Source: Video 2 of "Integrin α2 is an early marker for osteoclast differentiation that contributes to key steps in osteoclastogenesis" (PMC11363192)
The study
The authors use ER-Hoxb8 cells, conditionally immortalised mouse monocytic precursors. Removing estradiol and adding M-CSF and RANKL starts differentiation towards osteoclasts, the multinucleated bone-resorbing cells that arise by fusion of precursors. They knock out ITGA2, which encodes the α2 subunit of the collagen receptor integrin α2β1, by CRISPR/Cas9 and compare the cells with wild type.

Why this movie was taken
To follow the shape and behaviour of living cells during differentiation; Video 1 is the wild-type counterpart. By file name and supplement order this is the ITGA2-knockout population; no genotype is printed in the frames. Cells are on collagen-I-coated glass, in a single greyscale transmitted-light panel with no fluorescent marker (IncuCyte). One image every 10 min, stated as days 3.5-5 of differentiation; the printed clock runs from day 0, 9:40 to day 1, 23:50, apparently counting recording time. Scale bar 300 µm; field 1.70 x 1.27 mm.

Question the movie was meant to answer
How do cells lacking integrin α2 behave during this period in terms of shape, protrusions and interactions with neighbours?

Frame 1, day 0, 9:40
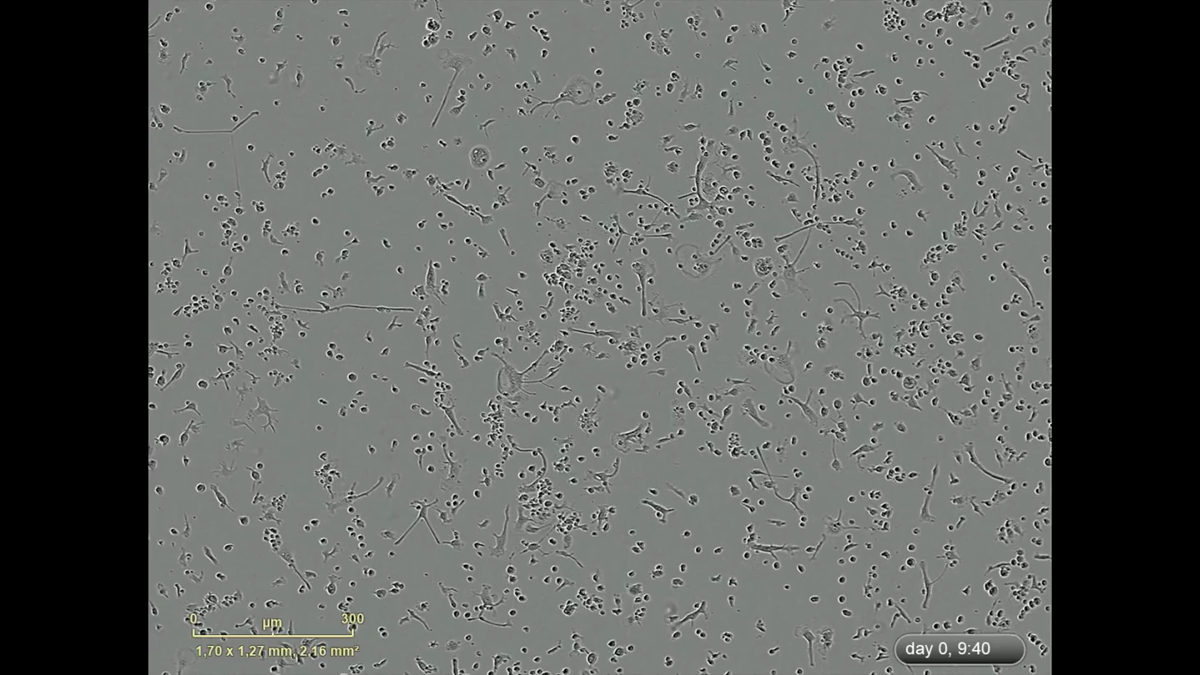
These cells are mouse monocytic precursors being driven towards osteoclasts. With estradiol withdrawn, the Hoxb8 block on differentiation lifts; M-CSF then sustains survival and motility, while RANKL switches on the osteoclast programme, including fusion proteins such as DC-STAMP. Precursors normally adhere, migrate, touch through protrusions and fuse, and the multinucleated products spread behind a belt of actin-rich podosomes. Integrin α2β1 is one of their links to collagen I, so the presumed ITGA2 knockout asks what happens to shape and contact when that link is lost. Other receptors, notably αvβ3 binding adsorbed serum proteins, could still support adhesion.

The population is now markedly mixed. Most cells remain small and compact, single or in grape-like clusters, so they are either weakly spread precursors or dying cells; a still image cannot separate these. Others have polarised into spindles or branched forms, including one slender, straight cell roughly 250 µm long. A much thinner thread, about 145 µm, runs from the kink of a bent cell to a compact one. It could be a tunnelling nanotube, a cell-to-cell connection that osteoclast precursors form abundantly before fusing (PMC8429379). A few much larger cells have spread a thin lamella and send several arms towards neighbours, so adhesion and protrusion clearly persist. These are probably early fusion products, but nuclei are not resolved, and no broad, rounded osteoclasts dominate the field. Whether the long processes are exploratory extensions, connections or tails that fail to retract needs the time course.

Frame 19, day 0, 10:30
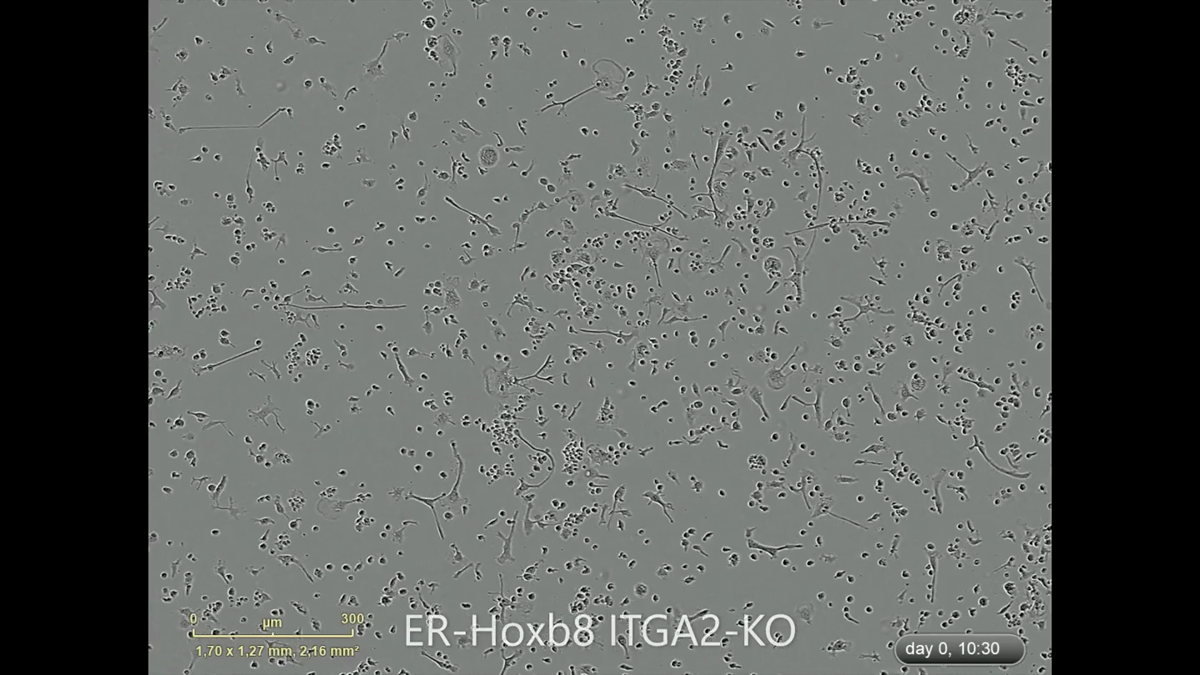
The knockout cells are moving and remodelling, but their long ends let go at very different rates. The printed label now confirms the ITGA2-KO genotype. Compact cells reshuffle within ten minutes, while the slender 250 µm cell keeps its place and loses only about 20 µm in 50 minutes, which fits stable anchorage better than brief probing. Near the top, one large cell's thin lamella advances some 40-50 µm and its branched process lengthens behind it, a tail that is not yet released. Close by, another spread cell draws in a tail of roughly 110 µm almost completely between 9:50 and 10:30. Rear release is therefore possible without α2, and probably depends on when contraction overcomes local adhesion; wild-type cells are needed to say whether it is slow.

The large, many-armed central cell keeps its branched arms, although its lamella reshapes. Below it, an elongated cell extends its spread front down until it appears to touch a three-armed neighbour, so cells lacking α2 can still meet; fusion is not resolved. Compact clusters loosen and regroup, suggesting weak attachment, though passive drift could contribute.

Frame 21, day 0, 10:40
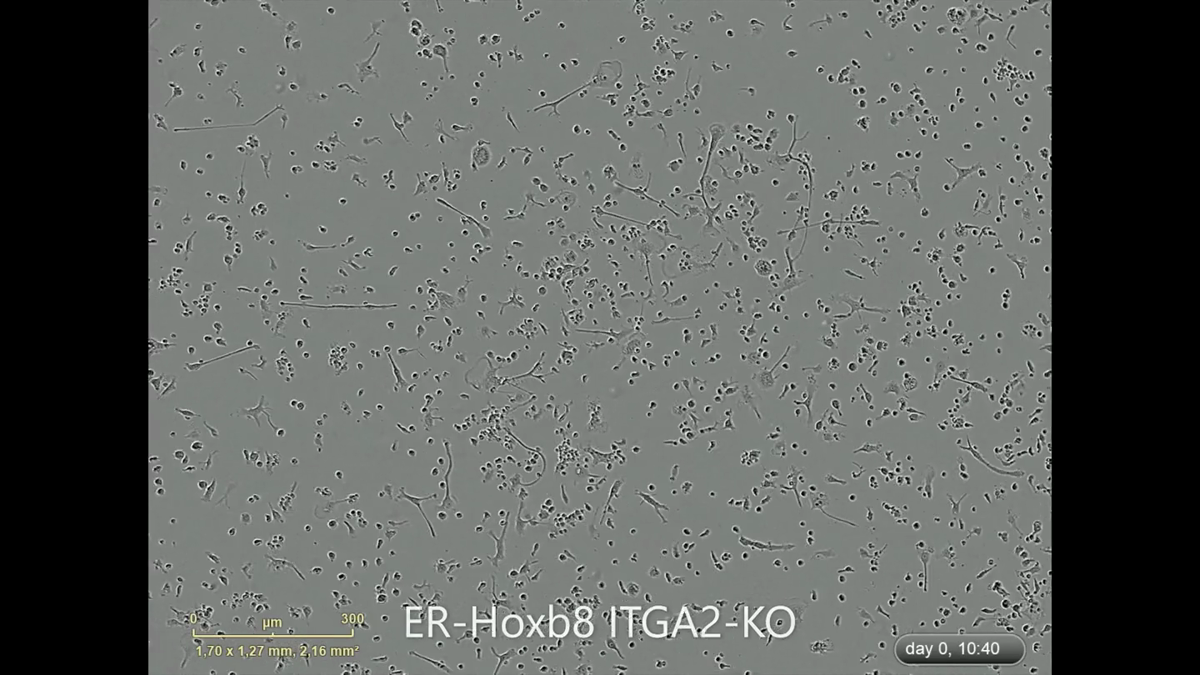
The large central knockout cell is polarising its protrusive activity. Its thin lamella opens into a broad, curved sheet that gains roughly 20 µm on the side opposite the branched arms (after allowing for a small shift of the whole field), while the arm tips hold their place. Actin polymerisation probably drives this front, and lasting adhesions probably anchor the arms. α2β1 is therefore not needed to spread a front on this surface, and the mismatch between active lamella and persistent arms noted earlier extends to a second large cell.

Contact is not progressing to fusion in the pair below. A narrow gap now separates the elongated cell from its three-armed neighbour, so the earlier touch was brief, or only a close approach. Beside the dense cluster, a flat, granular cell has drawn into a concave, several-armed body reaching towards compact neighbours, probably by contraction between adhesion points. Shared cytoplasm cannot be judged without resolved membranes.

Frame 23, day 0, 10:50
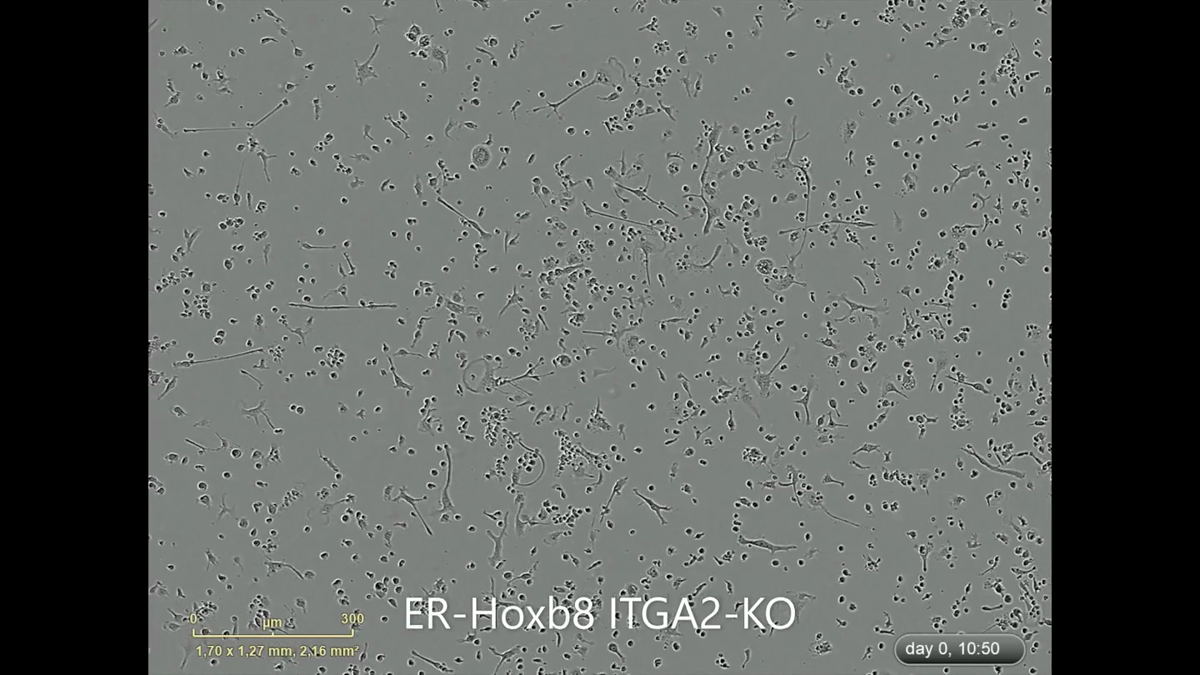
Adhesive knockout cells are drawing closer to the compact cells around them, while their anchored arms still hold. The concave, several-armed cell beside the dense cluster has spread a thin, granular sheet up to and apparently under the compact cells, closing the gap between them. A nearby flat, granular cell has narrowed into a triangle with one pointed process, probably by contraction against a remaining attachment. Below the large central cell, a thin curved cell extends its free end by perhaps 15 µm, and several compact cells now lie inside its arc. Close contact therefore forms without α2, but fusion, engulfment and simple overlap look alike here; drifting compact cells could also collect against adherent ones.

In the large central cell, the lamella becomes rounder but its front advances only a few micrometres, so protrusion appears to come in bursts. The 250 µm process seems slightly shorter, suggesting slow retraction rather than permanent anchorage.

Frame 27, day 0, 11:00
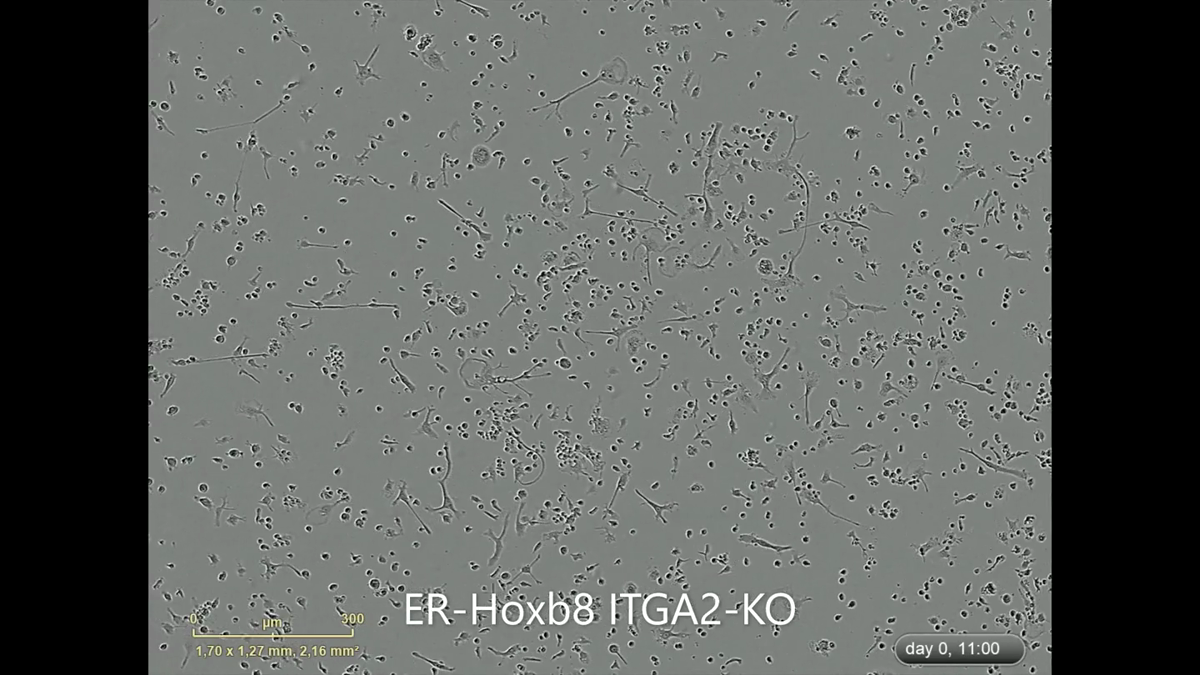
Long-tailed knockout cells are releasing their rear adhesions in steps. The bent cell had advanced its front by almost 50 µm since 9:40 while its rear followed by less than 20 µm; now the rear draws in about 25 µm within ten minutes and the front stays put. Front and rear therefore take turns, probably because actomyosin tension builds until old adhesions let go. The long straight cell holds at about 200 µm after losing roughly 50 µm since 9:40, so its slow retraction has paused rather than stopped being real.

The large central cell's lamella changes from a smooth curve to an angular outline, with little net advance, while its arms hold. This fits edge protrusion pausing or partly collapsing between anchored points.

Neighbour contacts remain changeable. The elongated cell splits its spread end into two side arms, one towards the three-armed cell it had touched, while that neighbour has withdrawn its facing arm, so the gap between them stays open. Fewer compact cells remain inside the curved cell's arc, so that gathering was transient. The several-armed cell now forms a tighter mass with its compact neighbours; clustering, engulfment or fusion could explain it.

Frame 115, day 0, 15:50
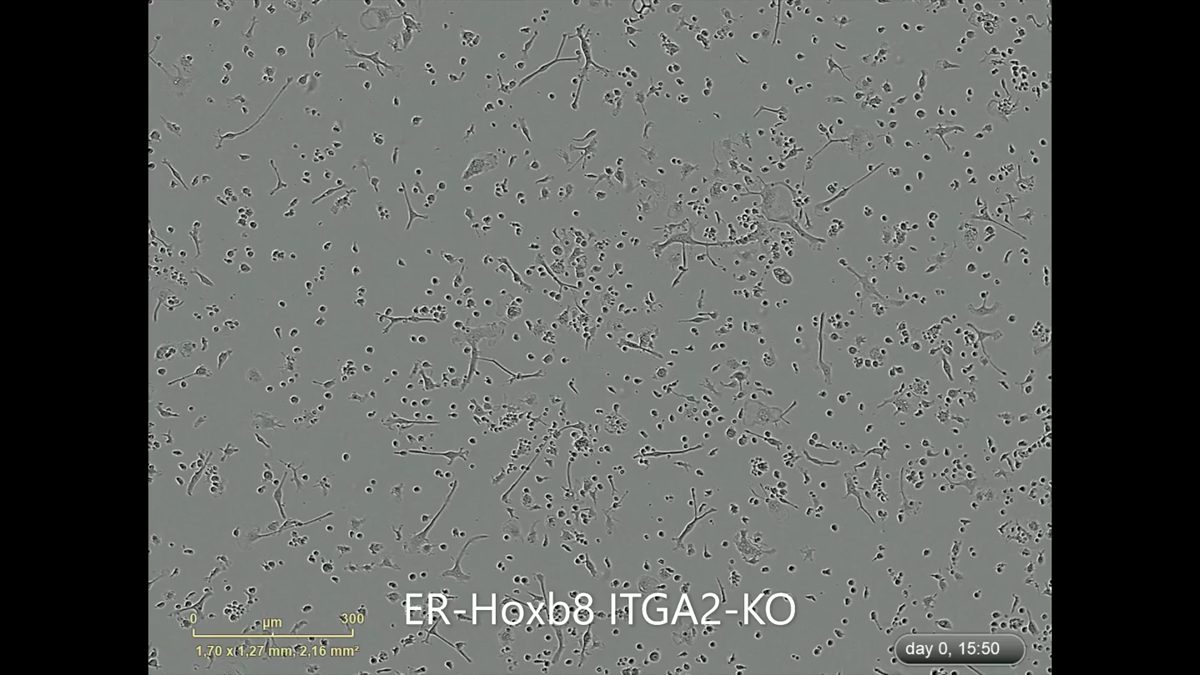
The knockout cells are building larger assemblies through repeated contact. Two long, large cells near the upper centre converge end to end by 14:10-14:30, when branched arms form an almost continuous bridge. By 15:50 this assembly spans about 320 µm, with a thin, rounded sheet at one side and long arms. Fusion is plausible, but not shown: nuclei and membranes are unresolved. The contact also coincides with a loss, because the link to one partner's upper spread body thins and parts by about 15:00; that body moves off with its own lamella, so pulling may split a long cell as its other end joins.

The long straight cell now behaves as if held at both ends. It stretches from 200 to roughly 260 µm by 13:00 as both ends advance outwards, holds until about 14:10, then shortens to about 140 µm by 15:30 as one end draws in. Contraction probably built up until adhesions at that end failed, so the mismatch seen earlier reflects delayed release rather than permanent anchorage.

The large cell near the top has lost its single fan-shaped front for several long arms, probably by competing protrusions. No broad, rounded osteoclasts dominate yet.

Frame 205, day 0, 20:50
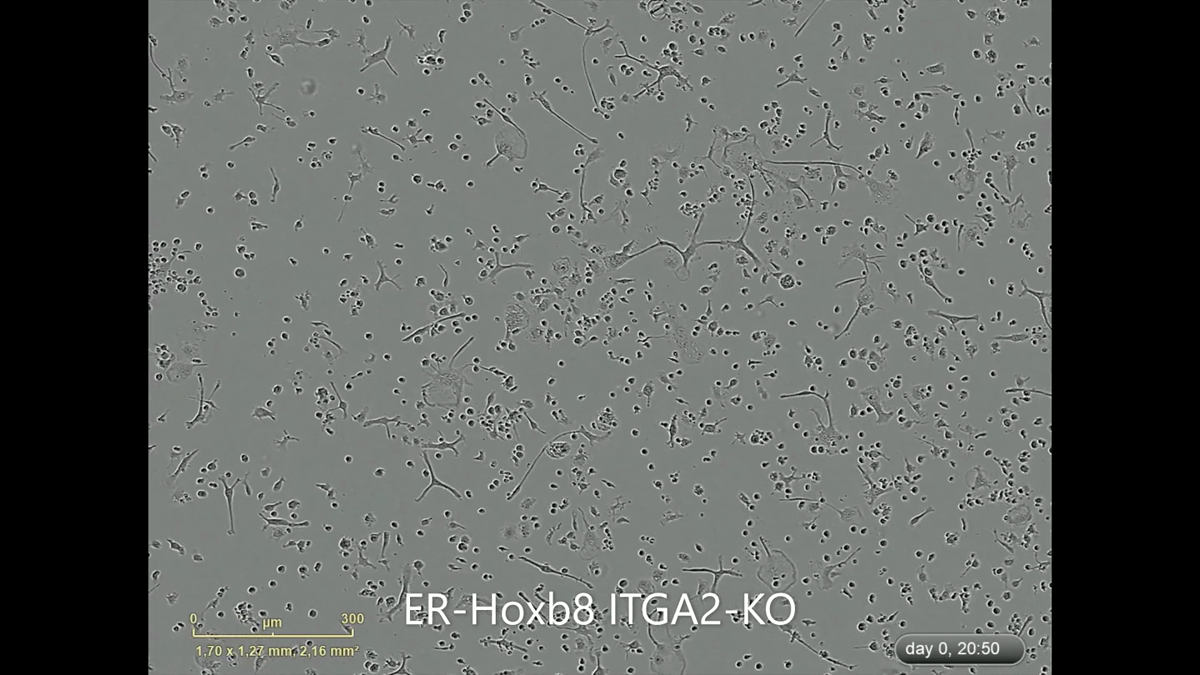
The knockout cells keep making contacts, but these contacts rearrange into a stretched network instead of consolidating into one broad cell. In the upper-centre assembly, the rounded sheet collapses into irregular arms by 17:30, a curved sheet spreads again by 18:20, and by 20:50 it has become thin and concave. The arms below now form a branched chain, apparently joined to the sheet by an arm roughly 140 µm long. Protrusion and contraction probably alternate between attached points, so my earlier "building" describes reach better than stable growth.

A neighbouring cell's process reaches or overlaps this sheet. Its curved process straightens and lengthens from about 100 to 200 µm as its spread front moves away, which suggests tension from a held rear. A membrane bridge is possible, but fusion remains unproven.

Spreading elsewhere is also short-lived: a large cell below has a rounded lamella at 20:00 and a much smaller one by 20:50. Without α2, cells still form sheets, but these hold poorly here; wild type must show whether that is specific to the knockout.

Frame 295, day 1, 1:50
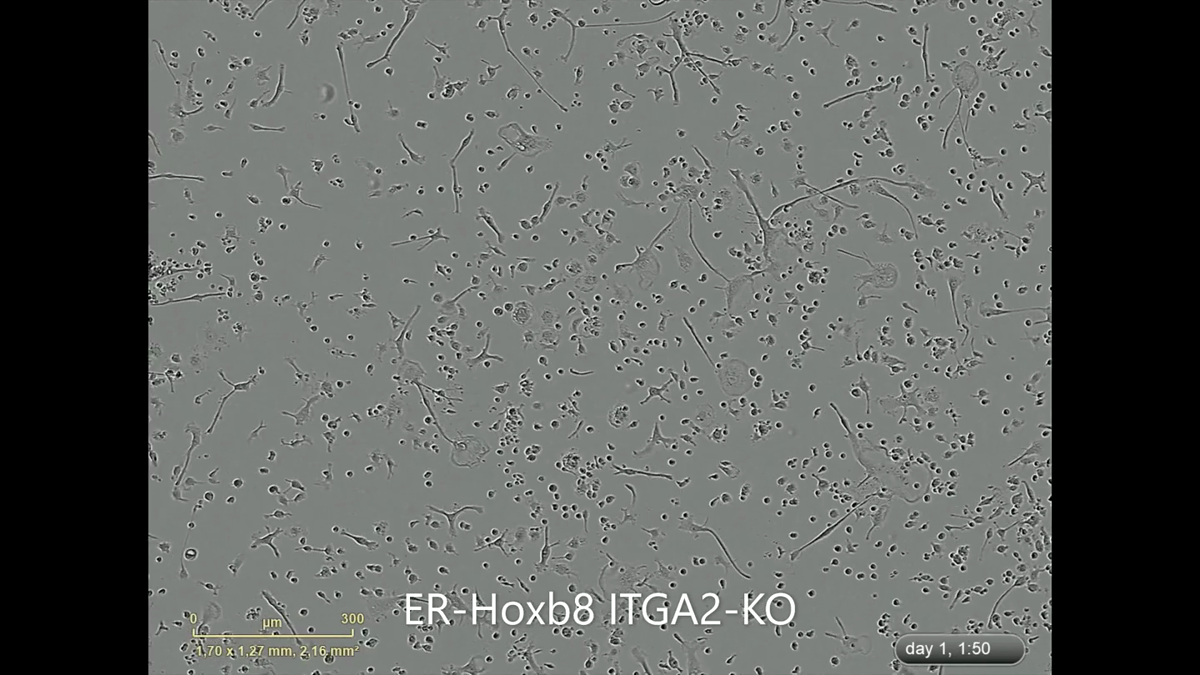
The knockout network loosens and re-forms while its long processes last. At 22:50 a lower chain is joined to the upper-centre body by a vertical arm. By 0:10 the chain has parted at the foot of that arm, and by 0:50 the arm has been drawn into the upper body, which spreads. By 1:50 this body has shifted down and meets the lower cell again, while its other process, more than 200 µm long, holds throughout. At the left end of the chain, a rounded sheet is open around 23:20 to 0:10, then shrinks to a small node trailing two thin processes, one of about 155 µm, each leading to a body with a spread margin. Competing fronts probably pull against each other, moving cytoplasm outwards. Continuous cytoplasm would imply fusion, but cells joined end to end would look the same.

Just below, a flat, granular cell polarises, draws out a tail, and by 0:10 carries a rounded disc about 65 µm wide. The disc persists for the next 100 minutes, hardly moving, while the tail shortens somewhat. My remark that sheets hold poorly was therefore too general: α2 is not required for a lasting rounded sheet, though large, tail-free osteoclasts still do not dominate.

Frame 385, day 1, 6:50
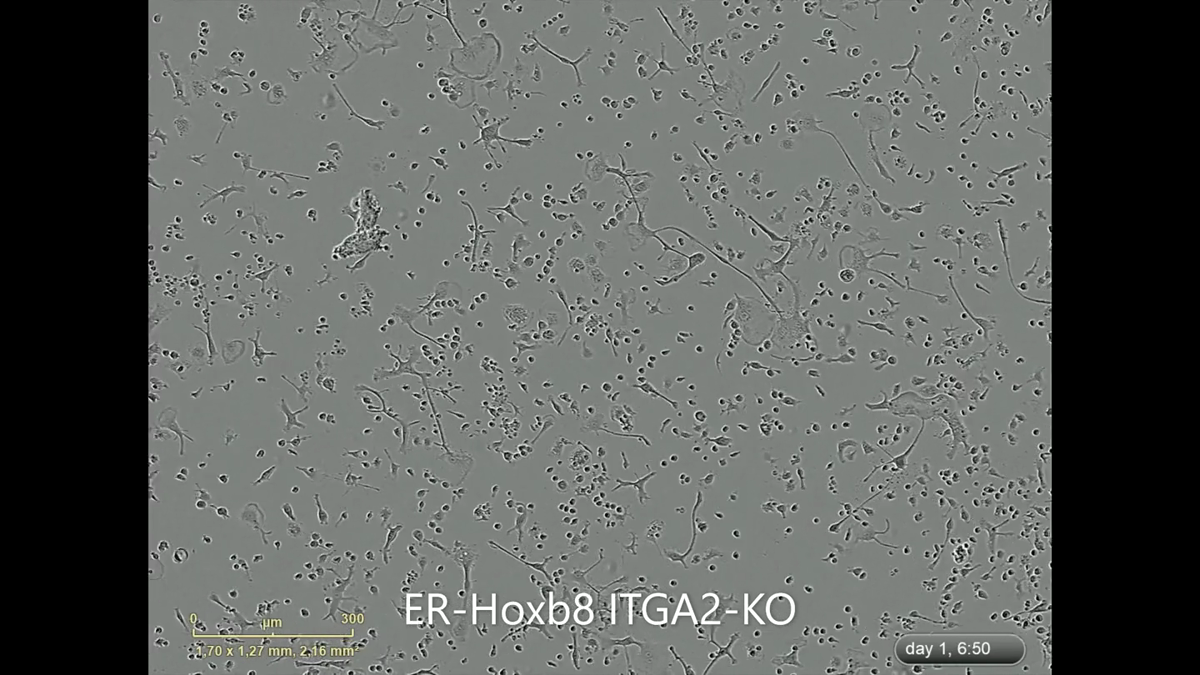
Two linked knockout cells now appear to merge. The body at the end of a process from the left-hand node draws up against the upper-centre body; at 4:20-4:40 they lie side by side with a visible boundary, and by 5:00-5:20 they share one smooth-rimmed sheet about 130 µm wide, still fed by both cells' processes. A lost boundary with a common rim makes fusion the likeliest reading, although overlap cannot be excluded without a membrane marker. Nanotube-like connections have been proposed to bring osteoclast fusion partners together (PMC8429379); here the long process, nearly 300 µm by 6:50, outlasts the merger.

The disc-bearing cell below contracts into arms around 3:30-4:00, leaves its thin tail behind, and re-spreads as a rounded sheet about 100 µm wide. By 6:50 it is pressed against the merged body, with a boundary still visible. Rounded, tail-free spreading is therefore possible without α2.

Left of centre, two bodies joined by a roughly 150 µm process both carry rounded sheets at 1:50. These give way to branched arms by 3:30-4:20, yet the process survives, and by 6:20-6:50 a thin sheet has reopened at the lower end. The rough mass newly present at upper left is probably a settled aggregate, not a fusion product.

